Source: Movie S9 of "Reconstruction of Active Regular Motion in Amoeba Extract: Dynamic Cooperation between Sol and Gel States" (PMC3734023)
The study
The authors study how cytoplasm behaves mechanically during amoeboid movement. They prepare a cytosolic extract and an actomyosin fraction from Amoeba proteus, film the two together outside the cell, and measure flow of the actomyosin fraction in a narrow silicone channel using fluorescent beads. They also make flow measurements in living amoebae.

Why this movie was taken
It is the living-cell measurement, to set beside the channel experiments. A living Amoeba proteus was stained with MitoTracker Deep Red FM, a mitochondrial dye, so the bright spots are stained mitochondria serving as tracers of cytoplasmic movement; no beads are mentioned for this movie. It is a single greyscale panel from a real-time spinning-disc confocal microscope, played at normal speed, 20 frames. The frame interval is not stated and no clock is printed. Scale bar (white, lower right) 10 µm. No drug treatment is mentioned. Cell edges and the front of the cell are not labelled.

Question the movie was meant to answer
How do the tracers move inside a living amoeba, and how do their direction and speed compare at different positions across the field?

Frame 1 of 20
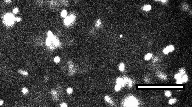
An Amoeba proteus moves by streaming its own interior: in other studies, a fluid endoplasm runs forward through a stiffer, actin-rich ectoplasm, turns to gel near the advancing front, and is replenished where gel liquefies toward the rear. Actomyosin contraction is thought to supply the pressure, though where the force arises and how solid or fluid each region is have long been debated. MitoTracker-stained mitochondria can report local flow: in other moving A. proteus, those near the membrane stay almost stationary while those deeper in the cell run fast (PMC9986612). Neighbours moving together would suggest plug-like or gel-like transport, while graded speeds would indicate shear.

Here the window, about 40 µm wide, covers only a small part of a cell that is usually hundreds of micrometres long, and no membrane or front is visible to tell endoplasm from ectoplasm. The mitochondria are scattered singly as compact bodies about 1–2 µm across, and some sit in clumps of roughly 3–5 µm, probably several mitochondria together or stained material in a larger organelle. Dim, diffuse ones probably lie above or below the focal plane, so the tracers occupy several depths. The dark spaces between them are unstained cytoplasm, not empty. Most are compact rather than drawn into streaks, but one frame cannot show whether this cytoplasm is flowing, or which way.

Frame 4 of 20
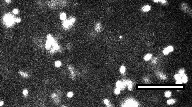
The cytoplasm is flowing, and it is being sheared. Mitochondria in a central band all travel the same way across the short axis of the window, and those near the band's middle advance about 0.9 µm over three frame intervals. Those nearer the left flank move only about 0.2–0.4 µm, and several toward the right flank barely move. Movement is fairly steady from frame to frame, and the shared direction indicates bulk transport rather than Brownian jiggling.

The graded speeds argue against the whole field moving as one rigid plug. They fit a fluid stream dragged by slower material at its sides, probably endoplasm beside stiffer ectoplasm, although no boundary is labelled. Clumps largely keep their shape, so they are probably physically joined. One tiny body near the stream lags at about 0.2 µm, perhaps because it lies at another depth or is tethered. Without a visible cell front, this flow cannot yet be called forward, and without a frame interval only relative speeds can be given.

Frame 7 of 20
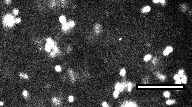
The stream continues in the same direction at a similar pace, without stopping or reversing. The fastest mitochondria, toward the downstream end of the left-central band, advance about 1 µm over three frame intervals, while those farther upstream move about 0.7–0.8 µm. Speed falls to about 0.3 µm toward the left flank, about 0.5 µm on the other side, and roughly 0.1 µm for most bodies farther right, so the gradient persists as expected for cytoplasm sheared between a moving core and slower, perhaps gel-like, margins.

Downstream, several mitochondria on the right side also drift slightly toward the stream, while one in the fast band shifts slightly the other way. The flow may be narrowing and accelerating there, but these sideways steps are small. The clumps stay together while their lobes shift slightly, perhaps because shear turns them. The tiny body now moves about 0.4 µm, close to its neighbours, which weakens my earlier suggestion of tethering. A blurred mitochondrion nearer the stream moves only about 0.3 µm, perhaps because flow also varies with depth.

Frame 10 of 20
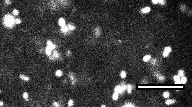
The stream keeps flowing in the same direction at an almost unchanged pace, and its parts are separating unevenly. The fastest single mitochondrion, just downstream of the left-central clump and called the leader here, again advances about 1 µm, while the clumps upstream move only about 0.6–0.75 µm, so the gap between it and the nearest clump widens. Another mitochondrion farther downstream advances only about 0.9 µm, so the leader is gaining on it and the band is not stretching along its whole length. The leader may be entering faster cytoplasm, or may simply lie nearer the stream's core or at another depth. Mitochondria near the right flank barely advance but creep about 0.1–0.2 µm toward the stream, which modestly strengthens the idea that fluid converges.

One elongated body, probably paired mitochondria, swings roughly 20° more upright on the slow right side. This turn matches the sense of the shear, though local motion could also cause it. Within the left-central clump, one lobe dims while the other stays bright, and the tiny body fades too, whereas a faint neighbour sharpens. These opposite changes suggest material tilting or moving through the focal plane rather than general bleaching, so the flow probably has a component in depth.

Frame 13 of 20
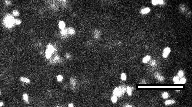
The stream keeps running the same way with no pause or reversal, and the leader keeps pulling away from the clumps behind it. It advances about 1.1 µm and a dim mitochondrion beside it about 1 µm, while those clumps cover only 0.6–0.8 µm, so the gap to the nearest clump widens again. That two neighbours move fast together suggests faster local flow rather than one organelle being pulled independently, though both may just lie nearer the stream's core.

Convergence also gains support: the leader veers about 0.2 µm toward the centre, while the leading lobe of the large downstream clump, which faces the stream, shifts about 0.2 µm toward it from the other side. That lobe runs slightly ahead of the clump's far lobe, as shear predicts, and its junction with the clump looks narrower, so the clump may be a loose association being deformed, not a rigid body.

Both flanks remain slow. The core of the left-flank clump moves only about 0.1 µm, while a smaller lobe attached to it creeps about 0.2 µm, perhaps turned by shear against stiffer cytoplasm. The tiny body has nearly faded from focus but still moved about 0.3–0.4 µm, again weakening tethering.

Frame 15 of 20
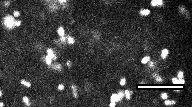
The stream moves much farther over this interval, almost entirely in its second step. The leading mitochondrion advances about 0.4 µm, then about 1.6 µm. Bodies across the stream lengthen their steps by a similar factor, about four to five, and even the nearly stationary left-flank clump steps about 0.2 µm instead of its usual 0.04 µm. So fast and slow cytoplasm jump in proportion. A pressure surge could scale a simple fluid flow in this way, but proportional jumps that include nearly still, perhaps gel-like flanks fit missed frames more simply. No clock is printed, so the cause stays open.

Shear shows clearly within the upper left-central clump. Its lobe nearer the stream's middle advances about 2 µm and its outer lobe about 1.4 µm, so they move apart, while the smaller lobe between them dims, probably leaving focus. The clump is probably not rigid, though tilting could contribute. On the left flank an elongated body turns toward the flow axis, as shear predicts, whereas the right-side pair hardly turns and another pair farther up on the right turns the wrong way. A mid-field mitochondrion blurs as it fades, so its apparent 0.2 µm step is too uncertain to show slower cytoplasm at another depth.

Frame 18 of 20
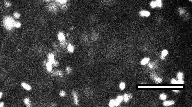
The stream keeps its direction and sheared profile, and its pace falls back before rising again. The leading mitochondrion advances about 0.3 µm and 0.4 µm per step, close to its earlier rate, then about 0.7 µm. Most bodies on both sides of the stream also take a longer last step, while the left-flank clump moves only about 0.25 µm in total. Brief pressure pulses remain possible, but isolated long steps shared across the moving cytoplasm look more like uneven frame sampling, so I would not infer a contraction surge. In the ordinary steps, the upper clump's stream-facing lobe now covers about 0.4 µm, against about 0.25 µm per step before the jump, while flank bodies keep their old pace. It may have been carried into faster cytoplasm, or the core may have quickened.

Shear keeps drawing the upper clump apart: its stream-facing lobe advances about 1.7 µm and its outer lobe about 1.1 µm. The next clump lengthens slightly along the flow, but the gap from its front to the leader barely changes, so the leader's gain on it is not steady. The downstream clump is leaving the window; the part still visible drifts about 0.2–0.3 µm toward the stream, consistent with convergence. The leader dims, probably leaving focus.

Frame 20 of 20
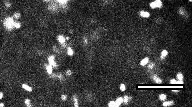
The stream ends the movie still running in its original direction and still sheared. The leading mitochondrion advances about 0.8 µm over these two steps, the upper clump's stream-facing lobe also nearly 0.8 µm and its outer lobe 0.6 µm. A body nearer the left flank moves only 0.3 µm, and those on the far right advance 0.1 µm or less. The two steps are similar, so no new surge appears, and the earlier jumps remain weak evidence for contraction pulses.

The leader again outruns the left-central clump, slightly widening their gap. It veers about 0.3 µm toward mid-field as it goes. It now looks ring-like, as does a faint neighbour, probably from defocus, while a mid-field speck sharpens; some motion through depth remains likely.

Overall, speed depends strongly on position. Direction is shared within the stream, but the right-flank bodies creep toward it about as far as they advance along it. Those bodies, spread over about 9 µm, all move at nearly the same low speed, as a coherent and probably gel-like region would. That fits fluid cytoplasm shearing beside stiffer material, but neither the driving force nor the cell's front can be identified here.

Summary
Amoeba proteus carries its organelles by streaming its cytoplasm. In other studies, fluid endoplasm runs through stiffer, actin-rich ectoplasm, with actomyosin contraction thought to supply the pressure; mitochondria near the membrane stay almost still while deeper ones run fast (PMC9986612). Here, MitoTracker-stained mitochondria report one sheared stream, already clear by frame 4 and never reversing through frame 20. No clock is printed, so times are frame numbers only.

Over the whole movie, the leading mitochondrion travels about 8.5 µm, bodies on the stream's right side about 4.5 µm, the left-flank clump about 1 µm, and bodies far to the right about 1–1.5 µm. The pace is nearly steady through frame 14. Long steps at frames 15 and 18 affect fast and slow mitochondria in rough proportion, even the nearly still left-flank clump, so uneven sampling explains them more simply than pressure pulses. The upper clump spreads, particularly from frame 13, and several mitochondria fade or sharpen, probably by moving through focus. The stream is probably endoplasm and the slow flanks probably more gel-like, but no cell edge, actin label or force measurement confirms this.

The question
The movie answers this partly. The tracers move by shared flow, fastest in the left-central band and slower toward both flanks. Frames 1, 7 and 13 show the gradient before the long steps, and frame 20 shows the total. Direction is shared within the stream, but left-side bodies also shift about 0.7 µm inward, and several right-flank bodies move as far toward the stream as along it.

The right flank is a plateau: bodies spread over about 9 µm move almost alike. Between them and the stream's right side, total travel drops from about 4 to 1.5 µm or less across a 4–5 µm strip without trackable bodies. The edge could therefore be a steep gradient or a slip surface. In the study's channel movies, speed varies gently at the slowest flow (Movie S5) but jumps several-fold near each side at the fastest (Movie S8); this window cannot settle which the living cell resembles.

Absolute speeds, the direction relative to the cell's front, and the full width of the profile remain unknown.

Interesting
1. Cytoplasm converges from both sides. The leader also pulls away from the clump behind it by about 3 µm, though through frame 13 it gains on the mitochondrion ahead, so acceleration along the stream is local at most. I am fairly sure of the convergence, unsure of its cause. Fast volumetric imaging with a membrane marker would test it.

2. The upper clump's two outermost lobes separate from about 2.2 to 3.5 µm (frames 6 to 20), mostly along the flow, while the lobe between them fades and the left-flank clump stays compact. Clumps in the stream may be loose associations that shear pulls apart. I am confident of the separation in this plane, but tilting could contribute. Three-dimensional tracking with markers for other organelles, at different flow speeds, could separate these.

3. The mid-field mitochondrion that fades by frame 15 travels about 2.4 µm through frame 14, against 3.3 µm for the upper clump's faster lobe. It also lies farther from the stream's core, so this is only a hint that speed varies with depth. My confidence is low. Tracking at several focal depths with an F-actin reporter would test it.

